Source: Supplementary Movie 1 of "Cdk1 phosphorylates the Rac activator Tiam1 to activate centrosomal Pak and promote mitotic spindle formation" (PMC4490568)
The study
The authors use cultured cells, mainly the MDCK II line, to ask how centrosome separation and spindle assembly are controlled in early mitosis, and whether the Rac activator Tiam1 and the kinases Pak1 and Pak2 take part. One test is to deplete each protein by siRNA and film the cells in monastrol, a drug that inhibits Eg5, a microtubule motor used to separate centrosomes.

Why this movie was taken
It is the control of that set. MDCK II cells carry histone-2B-GFP (chromosomes) and α-tubulin-RFP (microtubules). They received non-targeting siRNA for 2 days, then monastrol at an intermediate dose (25 µM), and were imaged by time-lapse confocal microscopy. Left panel: α-tubulin-RFP in grey. Middle: H2B-GFP in grey. Right: merge, with tubulin in green and H2B in blue. One frame every 5 min; the printed clock (hours:minutes) runs from -01:05 to 07:30. What time zero marks is not stated with the movie. No scale bar is given.

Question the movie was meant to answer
How do the chromosomes and microtubules of a control cell behave over time in this dose of monastrol, and how far through mitosis does the cell get?

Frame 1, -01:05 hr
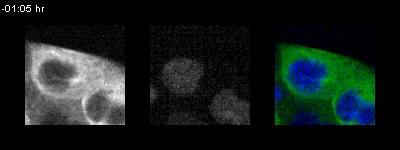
This MDCK II cell sits at the free edge of an epithelial island and is still in interphase, or at most approaching mitosis. Its nuclear envelope is closed, because α-tubulin-RFP is kept out of the nucleus, and its chromatin is uncondensed, because H2B-GFP is dim and even across a rounded nucleus. Tubulin fills the flattened cytoplasm as a dense interphase network. The brightest patch lies in a dent in the nuclear envelope and is probably the centrosome, where microtubules are nucleated and anchored. Whether it holds one centrosome or a duplicated pair cannot be resolved here. The neighbouring nuclei also look like interphase nuclei.

Normally, a cell entering mitosis moves its two centrosomes apart, largely through Eg5, a tetrameric kinesin that crosslinks antiparallel microtubules and slides them outward. The separated poles build a bipolar spindle, and the checkpoint delays anaphase until kinetochores are properly attached. Monastrol weakens Eg5, so the poles tend to stay together and form a monopolar aster ringed by chromosomes. In other work, forces that oppose separation decide whether partly inhibited Eg5 is enough. With Tiam1 and the Paks intact, this control tests whether the cell can overcome 25 µM drug, become bipolar and divide.

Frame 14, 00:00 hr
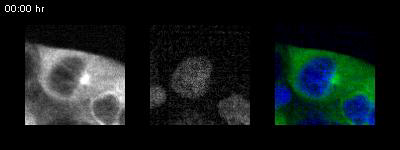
The cell is now probably in prophase, and its centrosome is gearing up for mitosis. For most of the hour the tubulin focus beside the nucleus stayed modest and variable. Within the last 10 minutes it became a compact, intense spot, now the brightest structure in the cell. This fits centrosome maturation, in which mitotic kinases such as Plk1 drive recruitment of pericentriolar material and γ-tubulin, raising microtubule nucleation. A shift in focus could add to the brightening.

The nuclear envelope is still closed, since tubulin remains excluded from the nucleus. The faint tubulin streaks across it, present since the start, probably mark microtubules in envelope folds. H2B-GFP has become grainier than in the neighbouring nuclei, perhaps early condensation, but no distinct chromosomes are visible. It also looks brighter, but the neighbours brighten by as much, so brightness is not evidence of condensation.

Only one focus is resolved, so if the centrosome has duplicated, the pair has not visibly separated. That is expected with Eg5 inhibited, though some untreated cells also separate their centrosomes only after envelope breakdown. Time zero coincides with this strong centrosomal brightening, so it probably marks a step of mitotic entry.

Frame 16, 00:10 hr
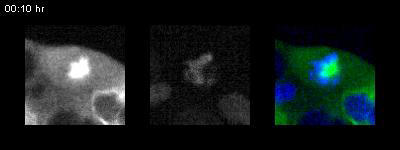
The cell has broken down its nuclear envelope and entered prometaphase with what looks like a monopolar spindle. At 00:05 tubulin was already invading the nuclear area, and the centrosomal focus had become an aster with spikes reaching among clumping chromatin. In this cell breakdown therefore falls within 5 minutes of time zero, although zero may be set by another sign of mitotic entry.

By 00:10 the chromosomes have condensed, their H2B-GFP now well above that of the neighbouring nuclei. They have drawn in from the full nuclear area to a curved band hugging one side of the aster, the side where the nucleus lay. Kinetochores captured by microtubules were probably hauled poleward, with dynein a likely motor.

The cytoplasm has become dimmer and more even in tubulin while the aster has grown, fitting Cdk1-driven dismantling of the interphase network and reuse of its tubulin in the spindle.

No second pole is visible, as expected if weakened Eg5 cannot push the centrosomes apart, but the saturated aster could hide a closely spaced pair.

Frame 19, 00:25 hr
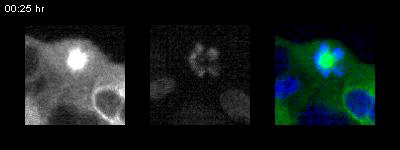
The cell has settled into a typical monopolar prometaphase, with its chromosomes spreading from one side of the aster to surround it. H2B-GFP is still a crescent at 00:15, but by 00:20 separate clumps also lie on the far side, and by 00:25 they form a gapped rosette around a now round, compact tubulin focus. Microtubules radiating from unseparated poles probably hold them at this distance, as poleward pull at kinetochores balances outward push on the arms by chromokinesins. A bipolar spindle seen end-on could give a similar ring, but the earlier one-sided crescent favours monopolarity.

The cell is also starting to round up. From 00:20 its free margin draws in and bulges around the spindle, which fits loosening adhesion and rising cortical tension in mitosis.

Any unattached kinetochores in this arrangement would keep the checkpoint active; no anaphase movement or second pole is visible.

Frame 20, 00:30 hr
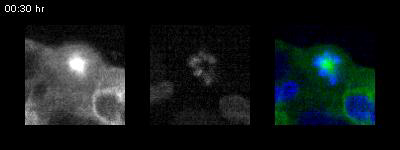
The cell remains in monopolar prometaphase, and its chromosomes are still moving around the unseparated poles. The H2B-GFP rosette persists, but its clumps have shifted within 5 minutes: those on the outer side sit closer together, while one on the side facing the cell body now lies further from the aster. Such movement probably reflects kinetochores gaining and losing microtubules, and chromosomes being pulled in or pushed out along them, rather than progress toward a metaphase plate.

The tubulin focus has become smaller and less evenly round. This could be early reshaping of the spindle, but the rounding cell may also have carried the aster partly out of the focal plane, so it is not evidence of pole separation; no second focus is resolved.

Rounding continues, as the free margin now forms a clearer dome over the spindle. The sister chromatids show no anaphase separation.

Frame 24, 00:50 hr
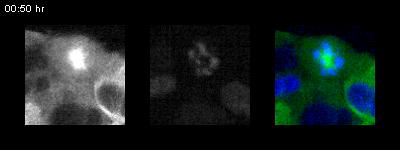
The cell is held in monopolar prometaphase, now about 50 minutes after envelope breakdown. The chromosomes keep shifting, but the H2B-GFP clumps always return to a gapped ring around the tubulin focus, closing into a more even ring by 00:50. They form no plate and show no anaphase separation, which fits a spindle assembly checkpoint kept active by kinetochores that lack stable, bipolar attachment.

The tubulin focus dims at 00:40 and 00:45, then recovers. H2B-GFP fades with it, so the spindle probably moved briefly out of focus rather than disassembling. At 00:45 and 00:50 the focus looks slightly elongated. Residual Eg5 activity could be starting to part the poles, but tilt of the aster could look the same, and two poles are not resolved.

The dome over the spindle has become less distinct as the neighbouring free edge advanced, so this interval gives no clear evidence of further rounding.

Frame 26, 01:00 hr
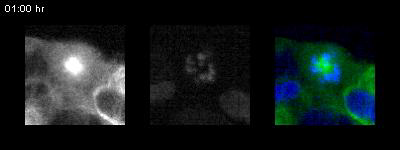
The cell is still held in monopolar prometaphase, an hour after envelope breakdown, and its chromosomes have not begun to align. The even ring of 00:50 has broken up again: by 00:55 the H2B-GFP clumps fall into two uneven groups on opposite sides of the aster, and by 01:00 the group nearer the free edge has itself split, leaving separate arcs with gaps. The two groups at 00:55 are not anaphase, because they do not move apart and the clumps regroup within 5 minutes. This probably reflects continuing turnover of kinetochore attachments, which would keep the checkpoint on.

The tubulin focus, slightly elongated at 00:50, is compact and nearly round at 01:00. That weakens the earlier suggestion that the poles were starting to part; tilt of the aster, or a brief separation that did not last, would fit better. Any residual Eg5 activity has not yet produced a visible second pole.

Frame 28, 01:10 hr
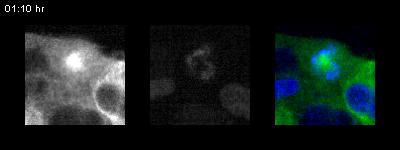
The cell remains in monopolar prometaphase, 70 minutes after envelope breakdown, with its chromosomes still changing places around one aster. At 01:05 some of the H2B-GFP on the side facing the free edge forms a streak pointing away from the aster. By 01:10 this material is part of a curved band wrapping the outer side, with a second group toward the cell body and gaps between them. Chromosome arms may have been pushed outward by chromokinesins and then drawn back through their kinetochores, though chromosomes moving through the focal plane could look similar. Neither group moves steadily away from the other, and no plate forms.

The tubulin focus is slightly smaller and less regular than at 01:00, and H2B-GFP is also dimmer, so a small focus change is likelier than spindle disassembly. No second pole is resolved. The cell therefore shows neither bipolarization nor mitotic exit, consistent with a checkpoint that is still active.

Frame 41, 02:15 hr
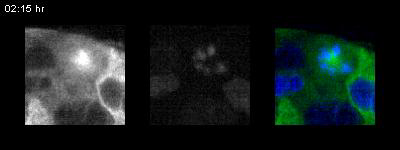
The cell is still arrested in monopolar prometaphase, now 2 h 15 min after envelope breakdown. That is well beyond the hour or less most untreated cultured epithelial cells need to reach anaphase, and it fits a sustained checkpoint with Cdk1 kept active. The H2B-GFP clumps keep regrouping around one aster, filling a fuller rosette at 01:30 and an open, gapped ring from 01:55, with one clump lying further out toward the neighbouring cell at 02:15. No plate or anaphase forms.

From 01:55 the chromatin appears as fewer, more compact blobs. Chromosomes often keep shortening during long arrests, as condensin continues to act, but clustering or focus could look the same.

The tubulin focus swells at 01:30, lengthens briefly at 02:05, and is smaller and rounder by 02:15. This fluctuation resembles earlier ones and gives no evidence of lasting pole separation. The domed margin, clear at 01:30, flattens by 01:45 as the adjoining edge advances, so neighbours may be spreading around the arrested cell.

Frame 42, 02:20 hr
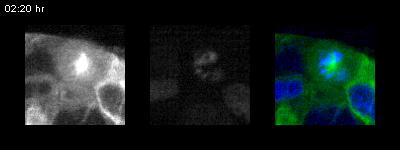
The cell remains in prometaphase arrest with no resolved second pole, but its aster has changed shape. The tubulin focus, fairly round at 02:15, is now larger, brighter and drawn out along the axis running from the free edge toward the cell interior, with short spikes that are probably microtubule bundles. Residual Eg5, or another outward force, could be starting to part the poles. However, neighbouring cells' microtubules also look sharper, so a focus change probably contributes, and similar elongations at 00:50 and 02:05 did not last. Only persistence or a second focus would show bipolarization.

The chromosomes still surround the aster rather than forming a plate. The H2B-GFP clump that lay further out toward the neighbouring cell no longer stands apart; its kinetochores may have pulled it poleward, or it may have left the focal plane. The remaining chromatin forms two arcs with a gap between them, and nothing indicates anaphase, so the checkpoint is probably still active.

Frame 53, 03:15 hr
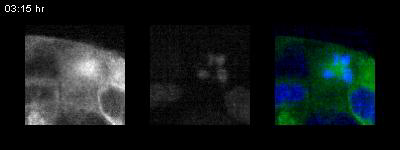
The cell is still in prometaphase arrest, 3 h 15 min after envelope breakdown, and its chromosomes have gathered into a few compact clusters around the spindle without forming a plate. At 02:40 and 02:45 the H2B-GFP lies in two groups separated by a gap, but this is not anaphase: the groups draw slightly closer rather than apart, the main tubulin focus sits between them close to one group, and by 02:50 they have broken into separate clumps. By 03:15 about four rounded clumps remain. Chromosomes probably bundle together as arms shorten and neighbours share microtubules.

The elongation seen at 02:20 lasts only until about 02:30, and the focus is rounder at 02:35. The focus becomes broad and lobed at 02:40, compact at 02:45, then drawn out again from 02:55 to 03:05, each time along a different axis. Residual Eg5 could be splaying the poles for minutes at a time, but no stable second pole is resolved.

By 03:15 the tubulin is dimmer and more diffuse while the chromatin stays condensed. The aster may be loosening, but neighbouring microtubules also look softer, so focus could explain it. Condensed chromatin without re-formed nuclei argues against mitotic exit so far.

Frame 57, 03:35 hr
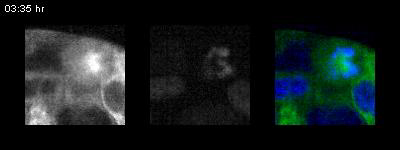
The cell is still held in prometaphase around a single aster, 3 h 35 min after envelope breakdown, and its spindle microtubules have not been lost. The tubulin focus brightens and lengthens at 03:20 to 03:25, fades together with H2B-GFP at 03:30, and is bright again by 03:35. The possible loosening noted at 03:15 was therefore more likely a focus change than spindle disassembly.

The chromosomes have become more one-sided. The compact clumps merge by 03:25 into a curved band on the flank facing the tubulin-rich neighbour, while the separate clump on the opposite side fades to a faint haze. Its chromosomes may have been drawn toward the pole or shifted out of the focal plane. By 03:35 the band has loosened into two arcs around the focus, so it was not a lasting metaphase plate.

The focus stays elongated from 03:20 to 03:35, about one and a half times as long as wide, and lies alongside the chromatin band rather than across it. Residual Eg5 may be holding the poles slightly splayed, or the aster may be tilted, but no second pole is resolved. Chromatin remains condensed without anaphase, consistent with continuing checkpoint arrest.

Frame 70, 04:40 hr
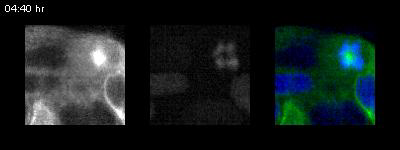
The cell is still arrested in monopolar prometaphase, 4 h 40 min after envelope breakdown, and its chromosomes have returned to surrounding the aster. The one-sided arrangement of 03:25 was therefore temporary, though it fades slowly: H2B-GFP stays heavier toward the tubulin-rich neighbour until about 04:00 and forms a closed, lobed rosette by 04:05.

The chromosomes now rearrange more slowly. The main lobes, one toward the free edge and one toward the neighbour's nucleus, keep nearly the same positions around the aster for most of this hour, whereas in the first three hours the pattern was largely lost within about 15 minutes. Their attachments may have become more stable, or shortened, bundled chromosomes may move less freely. At 04:40 the chromatin lies as two lobed arcs flanking the tubulin focus. This is not anaphase, because the arcs stay close together around one central focus rather than moving toward opposite poles.

The tubulin focus, diffuse in several frames between 03:45 and 04:00, is compact and bright by 04:40. The splaying suspected at 03:35 has not developed further, and no second pole is resolved. Some of the brightening may be focus, but the aster clearly persists after hours in drug.

At 04:40 the free margin bulges slightly more over the spindle, perhaps from renewed rounding or movement of the neighbouring cell. The condensed chromatin and persistent aster argue against mitotic slippage, so the checkpoint probably still holds.

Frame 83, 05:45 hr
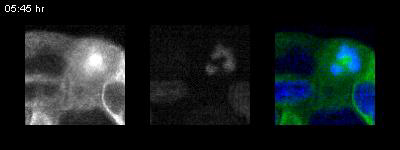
The cell is still arrested in prometaphase, 5 h 45 min after envelope breakdown, but its chromosomes have shifted from a rosette to a lopsided arrangement. At 04:50 the H2B-GFP clumps surround the aster fairly evenly. By 05:15 one compact clump projects toward the cell interior, and by 05:25 the rest form a curved band on the opposite side. This pattern lasts about 30 minutes, longer than many early regroupings. It is not anaphase: the groups are very unequal and do not keep separating. The clump may hold chromosomes attached to the pole on one side and pushed outward along their arms.

The tubulin focus stretches at 05:15 to 05:25, its long axis swinging toward this clump, then becomes broader and rounder by 05:40. Residual Eg5 could have splayed the poles briefly, or microtubules could have bundled toward the clump, but no second pole is resolved.

The margin has held a low dome over the spindle since about 04:50, and from 05:40 cytoplasmic tubulin brightens around the aster, consistent with some renewed rounding. Chromatin stays condensed, so there is still no sign of slippage.

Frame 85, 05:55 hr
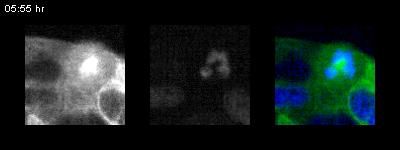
The cell is still in prometaphase arrest around one aster, 5 h 55 min after envelope breakdown, and the lopsided chromosome pattern has lasted another 10 minutes. H2B-GFP forms a horseshoe open toward the cell interior, with the compact clump at one end. At both 05:50 and 05:55 this clump stands slightly apart from the rest, at an almost unchanged distance from the aster. The absence of any progressive separation argues against anaphase and fits chromosomes held out on microtubules of the same aster, with poleward pull and outward push in balance.

The tubulin focus, broad and rounder at 05:45, is brighter and drawn out toward the clump at 05:50, and stays somewhat elongated at 05:55. Microtubules may be bundling toward those chromosomes, or residual Eg5 may be splaying the poles. Similar elongations have reversed before, and no second pole is resolved.

The margin still domes over the spindle, consistent with maintained rounding. The spindle's small shift matches movement of the neighbouring nucleus, so it probably reflects drift of the whole sheet or field. Chromatin remains condensed, with no sign of slippage.

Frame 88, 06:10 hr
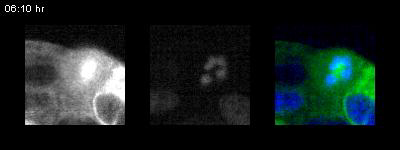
The cell is still arrested in prometaphase around one aster, 6 h 10 min after envelope breakdown, and its lopsided chromosome pattern has been modified rather than resolved. The main H2B-GFP band curls more tightly around the aster, while the compact clump toward the cell interior remains slightly apart. Since 05:15 this clump has shifted in and out without travelling steadily away, so its chromosomes are probably oscillating on attachments to the same unseparated poles. No plate or anaphase forms.

The tubulin focus dims at 06:00, is bright again at 06:05, and by 06:10 is clearly drawn out between the free edge and the clump. H2B-GFP also dims at 06:00, so focus explains the change in brightness. It does not readily explain the lengthening; residual Eg5 may be splaying the poles again, or the aster may be tilted, but no second pole is resolved.

The tubulin-rich neighbour encroaches on the cell's flank, probably by spreading, though the sheet is also drifting. The margin stays domed and the chromatin condensed, so the checkpoint probably still holds.

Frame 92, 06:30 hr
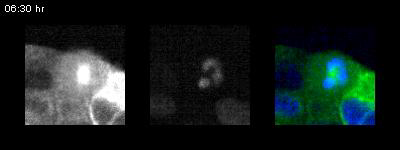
The cell is still arrested in prometaphase around one aster, 6 h 30 min after envelope breakdown, and its spindle geometry has barely changed. H2B-GFP keeps its horseshoe around the tubulin focus, with the compact clump still at the opening toward the cell interior. The lopsided pattern has now lasted more than an hour, so these chromosomes are rearranging less than they did early in the arrest. Their attachments may have become more stable, or the shortened chromosomes may be moving as bundled groups.

The tubulin focus stays elongated throughout, but its long axis turns slightly away from the clump by 06:20. Microtubules bundling toward that clump therefore explain the shape less well than before. Closely spaced poles held slightly apart by residual Eg5, or a tilted aster, remain possible. The focus does not lengthen or split, and no plate forms across it, so this is not bipolarization.

The margin remains domed and the chromatin condensed, with no anaphase or slippage.

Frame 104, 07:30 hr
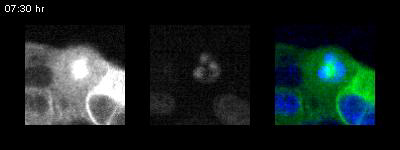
The cell ends the movie still arrested in monopolar prometaphase, 7 h 30 min after envelope breakdown, and its chromosomes have closed back around the aster. The H2B-GFP horseshoe lasts until about 06:50, then breaks into a few clumps, and the once-projecting clump draws in until, from about 07:00, it lies as close to the aster as the others. By 07:30 about three compact lobes, joined by fainter chromatin, ring the tubulin focus. The clump's outward position was thus long-lived but reversible.

The cell also rounds further. Around 06:40 to 06:50 the free margin rises into the strongest dome of the movie, the cell body stands out as a rounded profile beside its neighbours, and the tubulin focus swells to about its early prometaphase size. The dome has lowered only slightly by 07:30. Higher cortical tension could cause this, though the encroaching neighbour may also be squeezing the cell outward.

The focus is only slightly elongated at 07:30, about a quarter longer than wide, so the elongation seen around 06:30 did not lead to lasting pole separation.

The chromatin stays condensed, and no plate, anaphase or re-formed nucleus appears, so a sustained checkpoint probably holds the cell. Residual Eg5 at 25 µM monastrol did not make this cell visibly bipolar. Intact Tiam1 and Paks may contribute to that, because other work implicates Tiam1-Rac and Pak signalling in opposing Eg5 (PMC7262599), but this movie alone cannot show it. Nor can it show the cell's eventual fate, or how typical it is of controls.

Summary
In mitosis, centrosomes nucleate spindle microtubules, Eg5 pushes the poles apart, and the checkpoint delays anaphase until kinetochores are properly attached. Here monastrol weakens Eg5. The control cell is in interphase at -01:05. Its centrosomal tubulin focus brightens sharply by 00:00, probably through maturation, and the nuclear envelope breaks down between 00:00 and 00:05. By 00:10 the condensed chromosomes hug one side of a single aster, and by 00:25 they surround it, probably because poleward pull at kinetochores balances outward push on the arms. They stay around the aster to 07:30. For about three hours they regroup, often within 5 to 15 minutes, which suggests that attachments turn over; from about 03:20 the pattern changes more slowly. The chromatin gathers from about five or six clumps early on into three or four. A lopsided arrangement lasts from about 05:15 to 06:50, after which the projecting clump draws in and about three lobes remain. The tubulin focus repeatedly elongates and rounds up again, but no second pole resolves. The free margin domes most strongly around 06:40 to 07:00.

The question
The movie answers clearly for this one cell. It enters mitosis, reaches prometaphase, and remains there for about 7.5 hours. Frames 00:10 to 00:30 show a single aster surrounded by condensed chromosomes; 02:20, 05:45 and 07:30 show the same state, without a metaphase plate, anaphase or re-formed nuclei. Residual Eg5 at 25 µM therefore did not produce a visible bipolar spindle. The companion movies, one cell each in the same drug, give the contrast: the Tiam1-, Pak1- and Pak2-depleted cells all show two tubulin foci, become bipolar and enter anaphase by about 00:55 to 01:30 on their clocks. This fits other work implicating Tiam1-Rac and Pak signalling in opposing Eg5 (PMC7262599), so the intact proteins may help keep the control monopolar. The movie answers only partly for control cells in general, since one cell gives no frequency. It cannot show eventual fate, checkpoint activity or closely spaced poles.

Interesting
The chromosomes appear to coalesce, from about five or six clumps in the first 90 minutes to three or four in the last hour. Arms keep shortening and thickening for at least six hours in cells arrested with colcemid (PMC12592473), so continued compaction could contribute, as could chromosome clustering. I am fairly sure of the change, because the late lobes are at least as bright as the early clumps and so not simply out of focus, but less sure of the cause. Z-stacks with labelled kinetochores and condensin depletion would test it.

The tubulin focus lengthens reversibly, as at 02:20 to 02:30 and for about an hour from 05:50. Residual Eg5 may part the poles slightly before opposing forces close them. The elongation does not follow the sharpness of neighbouring cells, so focus alone is a poor explanation, but tilt could look the same and confidence stays low. Centrin or γ-tubulin imaging in 3D, across monastrol doses and with Tiam1 or Pak depleted, would distinguish these.

The free margin domes over the spindle, flattens by 01:45 and domes again late, most strongly around 06:40 to 07:00, while a tubulin-rich neighbour encroaches on its flank. Neighbours may constrain rounding at the island edge, or squeeze the cell outward. I am fairly sure that the margin changes, but unsure why, since the sheet also drifts. Membrane and myosin reporters, with laser ablation of neighbours or junctions, would test this.

